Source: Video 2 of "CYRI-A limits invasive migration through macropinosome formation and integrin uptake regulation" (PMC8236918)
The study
CYRI-A and CYRI-B bind the small GTPase RAC1, which drives branched actin assembly. The authors put fluorescent tags inside the proteins (after proline 16 of CYRI-A or 17 of CYRI-B), because tags at either end disrupt function, and image them in cultured cells.

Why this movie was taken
It compares the two proteins across cell lines and against other markers. Seven labelled clips play in sequence: 1, COS-7, GFP-CYRI-B alone; 2, HEK293T, GFP-CYRI-A with mCherry-RAB5A (early endosome marker); 3, COS-7, GFP-CYRI-B with mCherry-RAB5A; 4, CHL-1 and 5, HEK293T, GFP-CYRI-A with 70 kD dextran; 6, HEK293T, GFP alone (control) with dextran; 7, HEK293T, GFP-CYRI-A with dextran. GFP is cyan; RAB5A or dextran is magenta. Dextran is a fluid-phase uptake marker supplied in the medium. Clip 2 has arrowheads added by the authors. Airyscan imaging, 9 s per frame, played at 10 frames per second. Scale bar 10 µm in clips 1 and 7.

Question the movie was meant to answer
Where in the cell are CYRI-A and CYRI-B, how does their signal change over time, and how does it relate to RAB5A and to dextran?

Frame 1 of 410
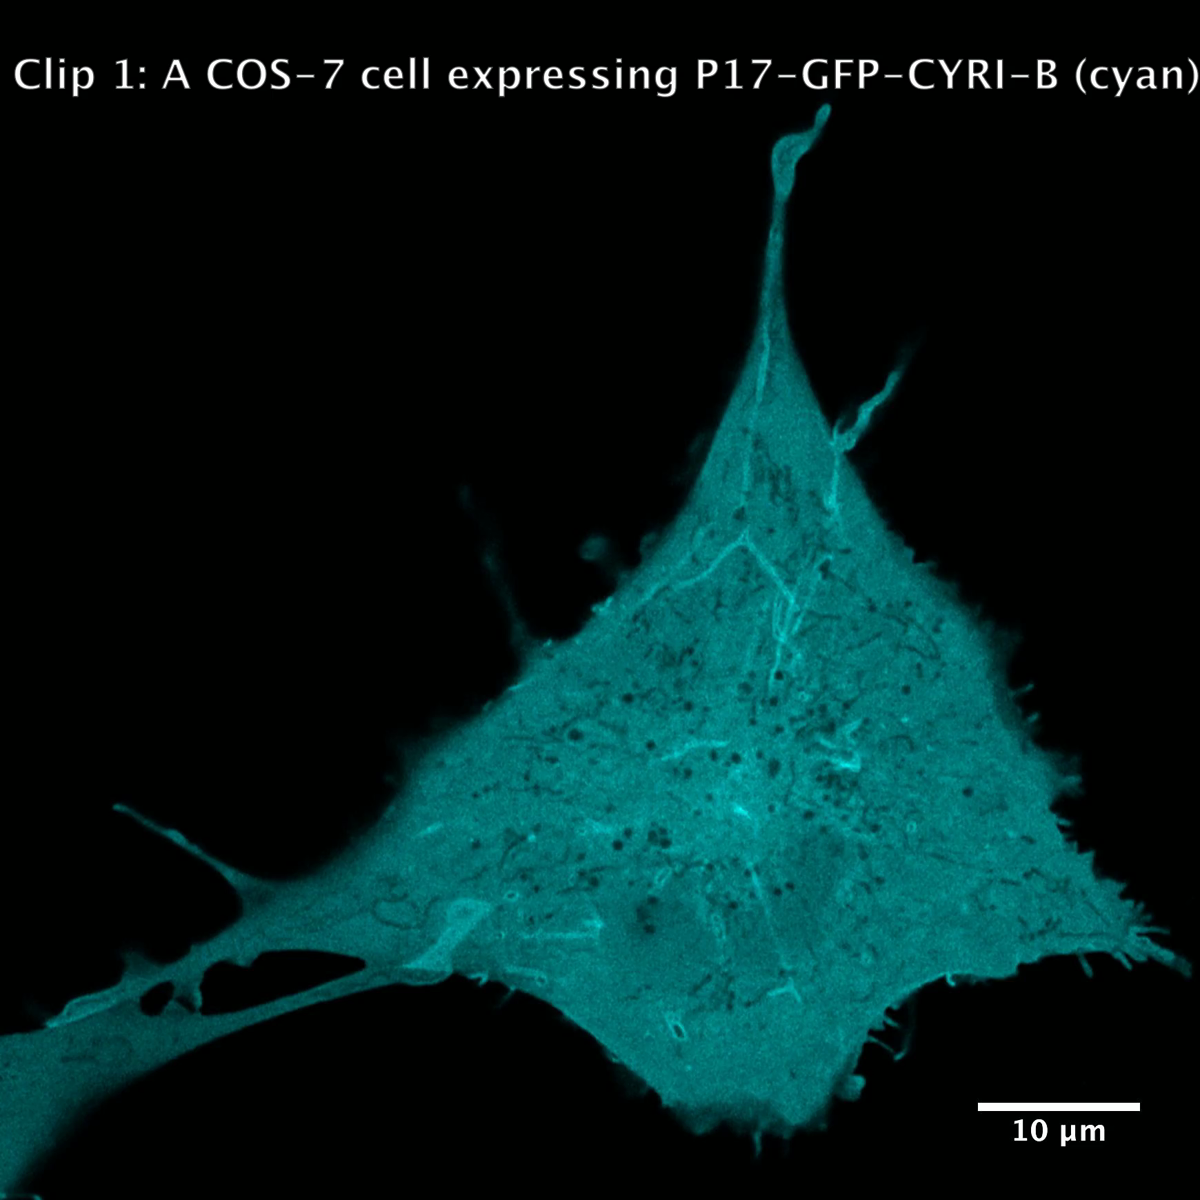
CYRI-B is a brake on branched actin assembly. In earlier work, active RAC1 at the plasma membrane recruits the Scar/WAVE complex, which switches on Arp2/3 to push out lamellipodia and ruffles; CYRI proteins bind the same active RAC1 and so limit that signal. CYRI-B reaches membranes partly through a lipid (myristoyl) anchor at its N terminus, which helps explain why the GFP sits inside the protein. Ruffles can also fold over and trap medium in macropinosomes, which then mature through RAB5-positive stages, so the RAB5A and dextran clips will test whether CYRIs act on this uptake route.

This spread COS-7 cell holds CYRI-B in two pools. A large cytosolic pool fills the cell and leaves organelles unlabelled: threads that are probably mitochondria, and round bodies that could be endosomes, lysosomes or lipid droplets. A membrane-associated pool stands out above it on the spiky edge, on long, sometimes branched lines across the cell body, and on a few small rings around dimmer centres. The lines could be internal membrane tubules or folds of the cell surface, and the rings are probably vesicles. Most round bodies lack a CYRI-B coat, so the protein apparently selects particular membranes. One frame cannot show whether it comes and goes.

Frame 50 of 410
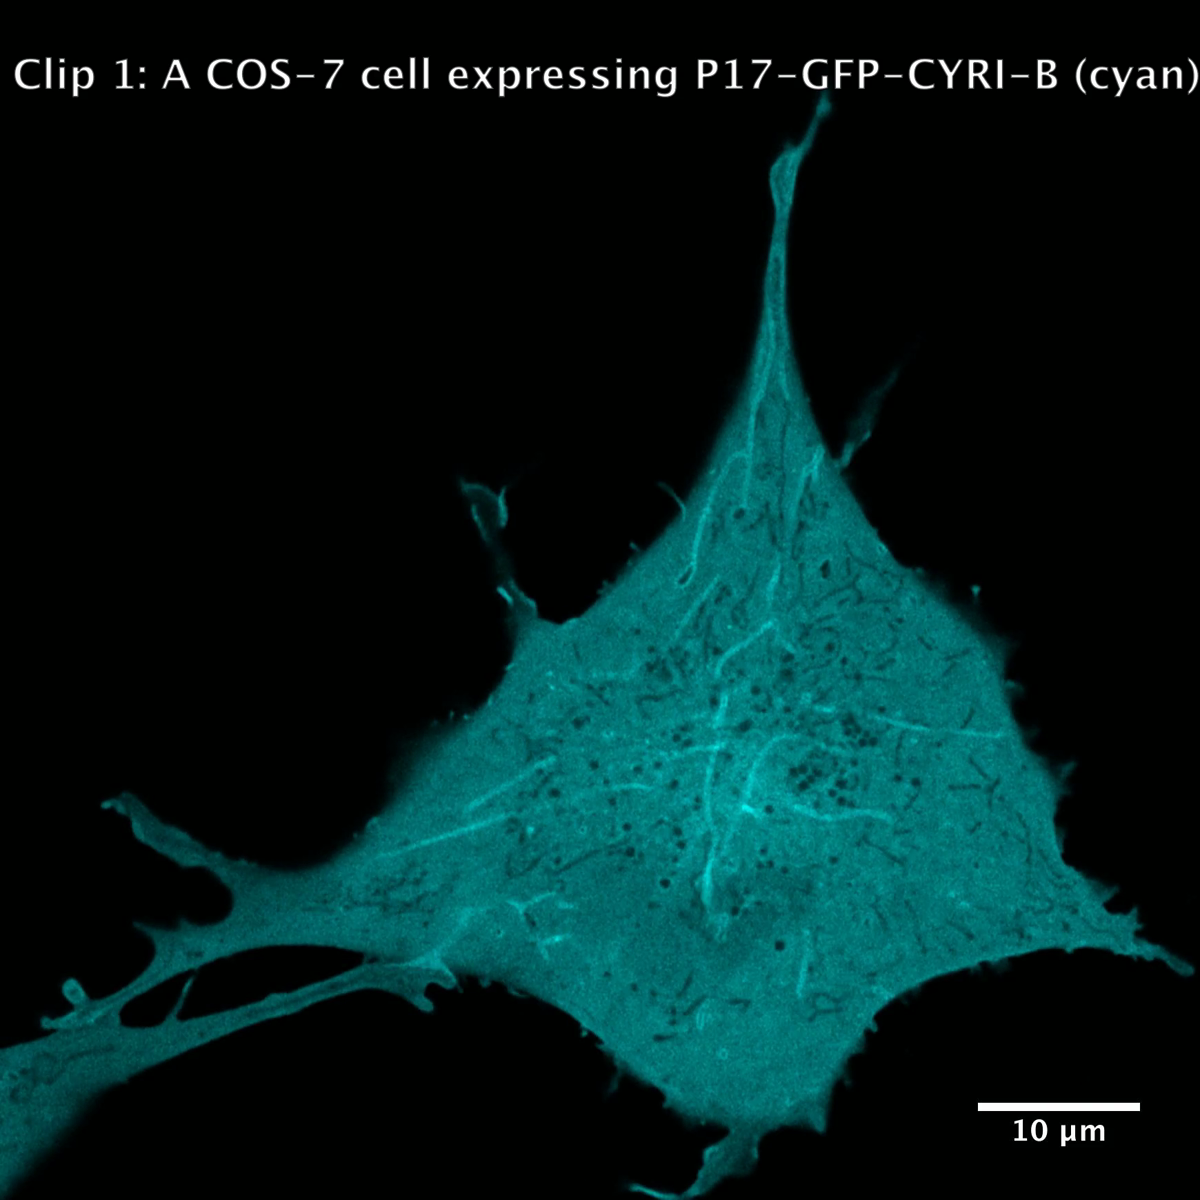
CYRI-B's membrane pool is rearranging over about seven minutes, while its cytosolic pool stays broadly even. Branched lines in the upper cell body give way to long, bent ones, then to shorter fragments. Later, new lines cross the cell centre, one lengthening to well over 10 µm. The whole pattern turns over within minutes, so CYRI-B is not marking a fixed scaffold.

This favours dynamic membrane tubules over static surface folds, though mobile folds or lines moving through focus remain possible. Several late lines run outward from the region of a persistent bright spot beside the clustered round bodies. That spot may be a juxtanuclear recycling compartment near the microtubule-organizing centre, with motors drawing tubules out along microtubules, but neither is labelled here.

Most round bodies still lack a coat, supporting selective binding. The cell stays in place while its edge remains active, pushing out a larger protrusion at its lower margin, so CYRI-B at this level does not abolish protrusion.

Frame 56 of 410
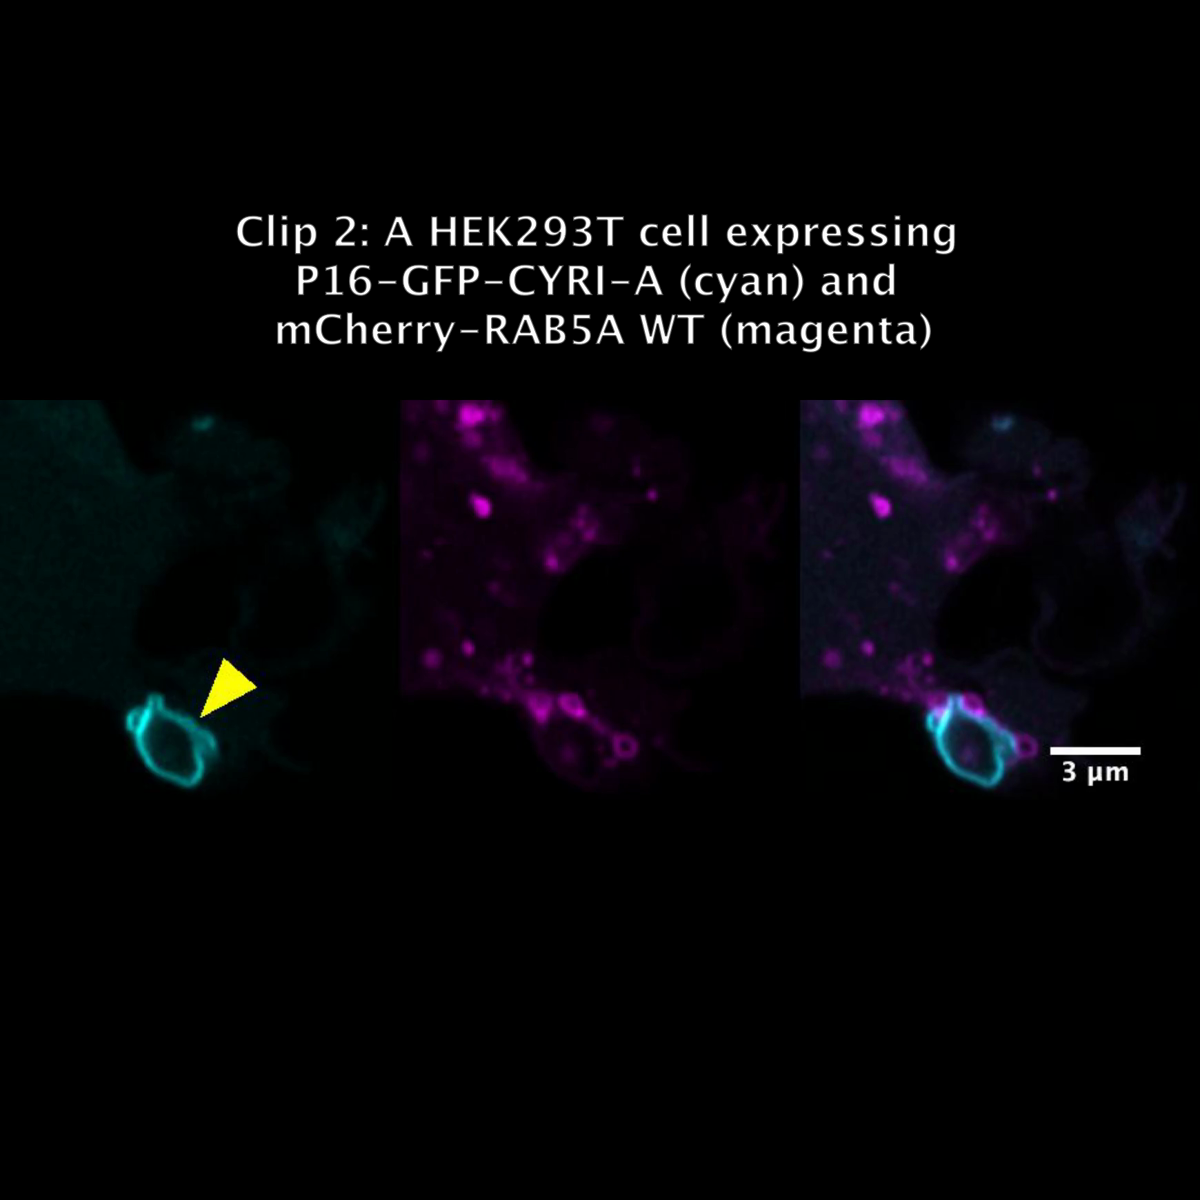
The movie now turns to CYRI-A in a different cell, a HEK293T also expressing RAB5A, so differences from clip 1 are not changes over time. CYRI-A is concentrated on one irregular compartment about 3 µm across, at the base of a thin protrusion at the cell margin, and its cytosolic pool looks faint beside this ring. Such selective enrichment suggests something on this membrane recruits it, plausibly active RAC1.

The size, uneven outline and position by the edge fit a young macropinosome, but without a fluid marker an open cup or folded ruffle cut in cross-section would look similar. RAB5A sits mainly on separate small endosomes, including rings under 1 µm wide pressed against the compartment, and forms no comparable coat around it. The two proteins therefore mark largely different membranes here. One possibility is that CYRI-A comes first and RAB5A arrives later, perhaps by endosome fusion, but a single moment cannot show that order.

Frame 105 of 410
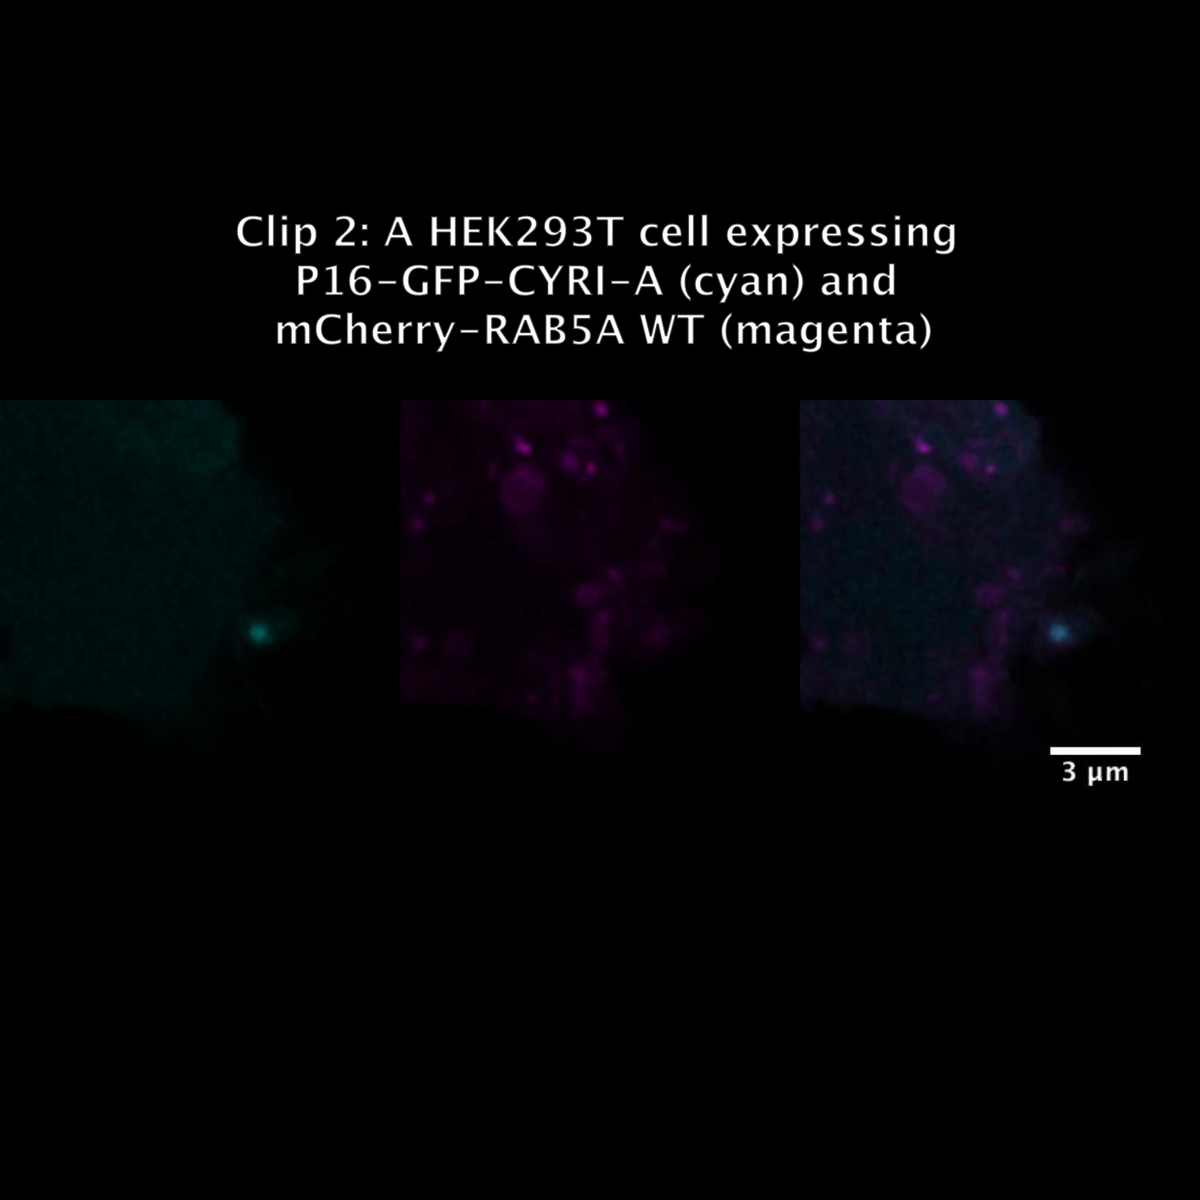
The HEK293T cell passes each compartment from CYRI-A to RAB5A, so the separation I described earlier was largely one of timing on the same membrane. The first compartment loses most of its CYRI-A within about 45 s, while RAB5A climbs from the first frames onward, with small RAB5A-positive bodies clustered against it. It then becomes smoother and moves inward as a vacuole whose RAB5A coat fades. A second compartment carries CYRI-A for about 80 s, mostly alone; RAB5A rises only in its last 20 to 30 s and keeps rising afterwards. A smaller third repeats this order, with CYRI-A for about 90 s, then a bright RAB5A ring.

Repeated formation at the edge, rounding and inward movement strongly favour macropinosomes. RAB5A rises as CYRI-A falls, so the handover is an overlap of a few frames rather than a long shared stage. CYRI-A may leave as active RAC1 is lost, while the docked endosomes may deliver RAB5A by fusion, though recruitment from the cytosol is also possible. RAB5A's later fading probably reflects further maturation; bleaching alone cannot explain it, because newer vacuoles brighten while the older one dims. Now a fresh CYRI-A spot sits at the margin, perhaps another cycle starting.

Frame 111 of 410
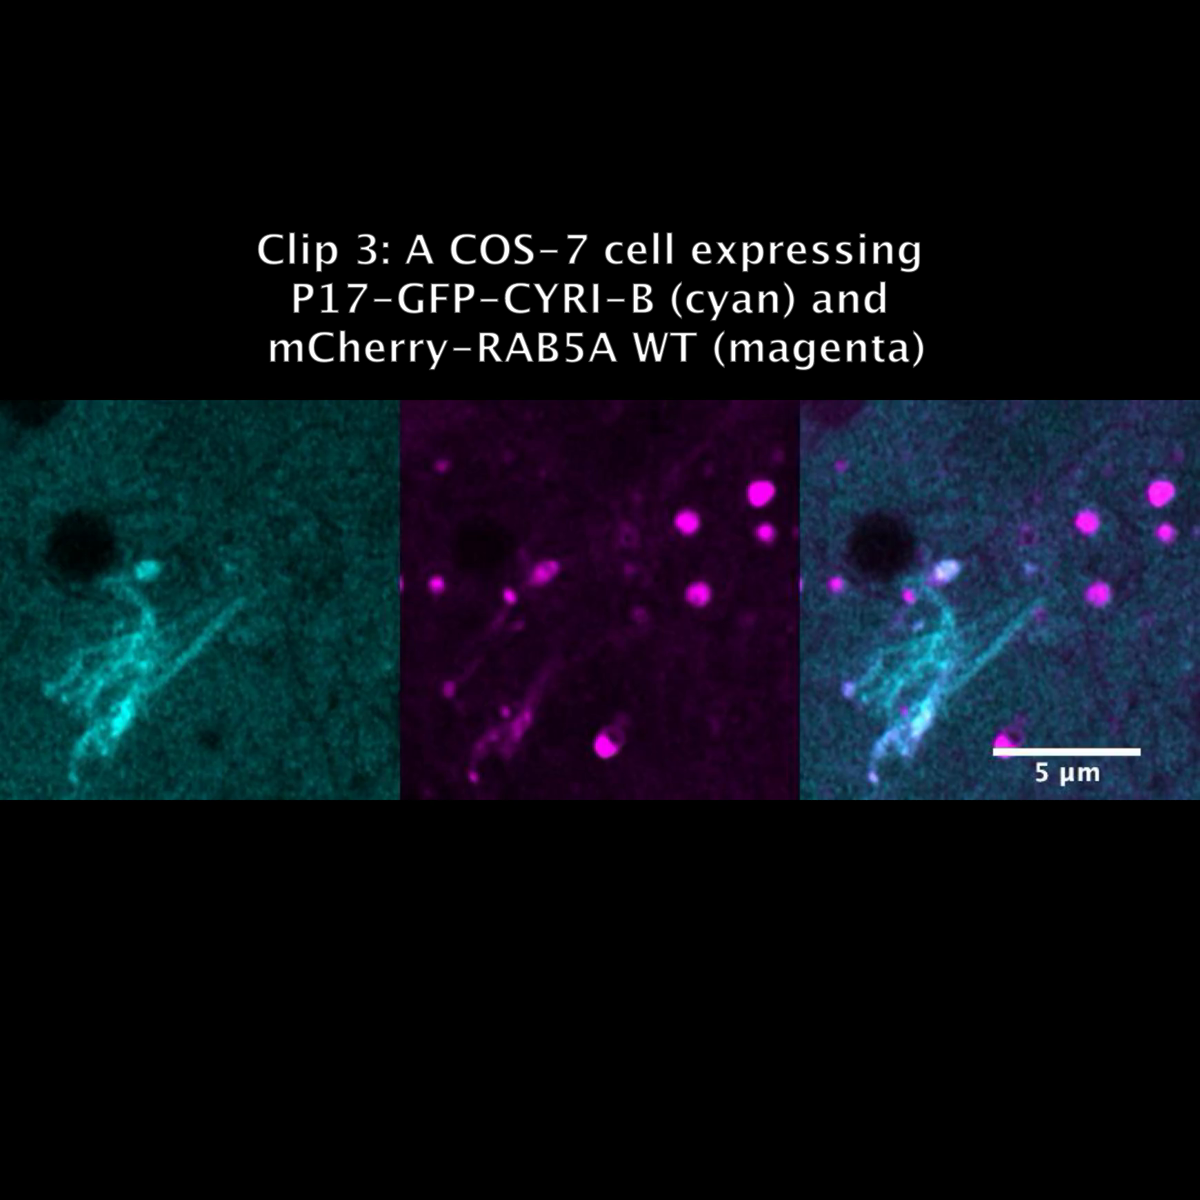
CYRI-B again sits on thin tubules in this new clip of a different COS-7 cell, and RAB5A now shows that this network partly meets the early endosome system. CYRI-B coats a bundle of branching tubules, one nearly straight for about 5 µm, above an even cytosolic pool. RAB5A is weak or absent along many strands but coincides with CYRI-B at the thick base of the bundle, at some tubule tips and on a small elongated body beside a large unlabelled vacuole or droplet. Its uneven match to CYRI-B argues against simple bleed-through.

The brightest RAB5A endosomes, by contrast, carry no obvious CYRI-B. RAB5A alone therefore does not recruit it; active RAC1 or membrane lipids may select the tubules. The shared spots could be contact sites or endosomes giving rise to tubules. A single moment cannot tell these apart, or show whether CYRI-B hands over to RAB5A as CYRI-A did.

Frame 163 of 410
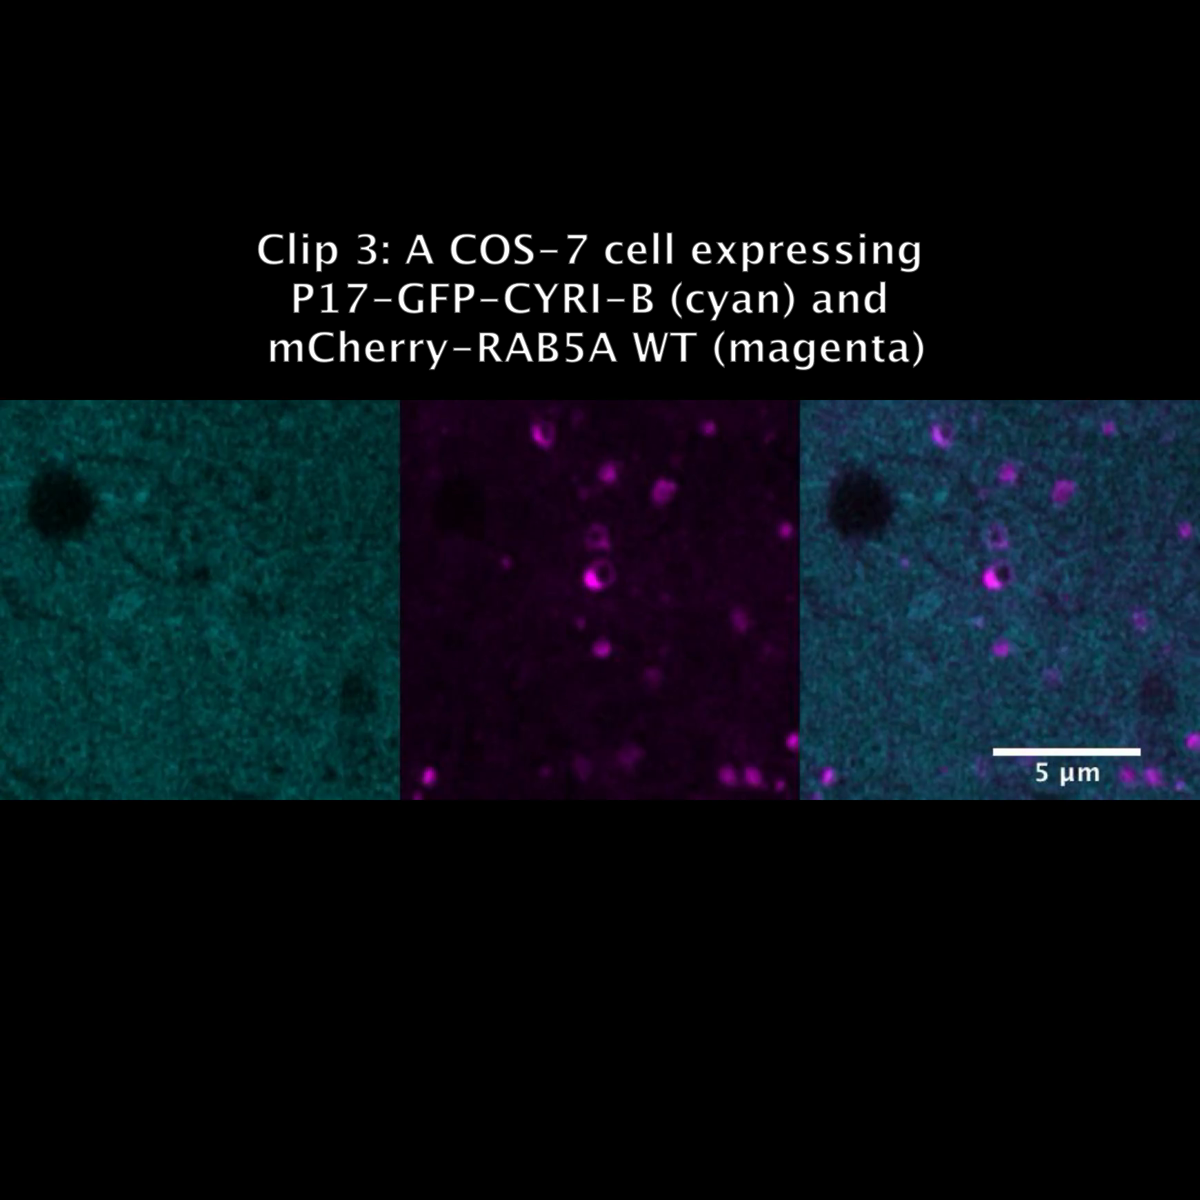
CYRI-B leaves this membrane system within about eight minutes, as a tubule network gives way to RAB5A-positive vesicles. The bundle first condenses at one end into a very bright CYRI-B mass, then spreads again into branched tubules, several carrying RAB5A along their length. Over roughly the next 80 s the network disappears, and rounded compartments about 1 µm across, carrying both proteins, occupy its former area. One such ring appears at a tubule branch point where a small RAB5A ring was already present, and it outlasts the tubule arms by about a minute. CYRI-B then fades from these compartments while RAB5A remains, leaving RAB5A rings and crescents in a nearly uniform CYRI-B cytosol. The cytosolic level does not fall meanwhile, which rules out bleaching as the cause and suggests release from membrane.

This resembles CYRI-A's handover, but with a clearer period of overlap and starting from tubules. The tubules may round up, break into vesicles or collapse into RAB5A endosomes already docked on them; some may also have left focus. Loss of active RAC1 or of a membrane lipid could release CYRI-B. My earlier suggestion of a recycling compartment now looks less favoured for this network: an uptake intermediate entering the early endosome system fits better, though its surface origin is not shown.

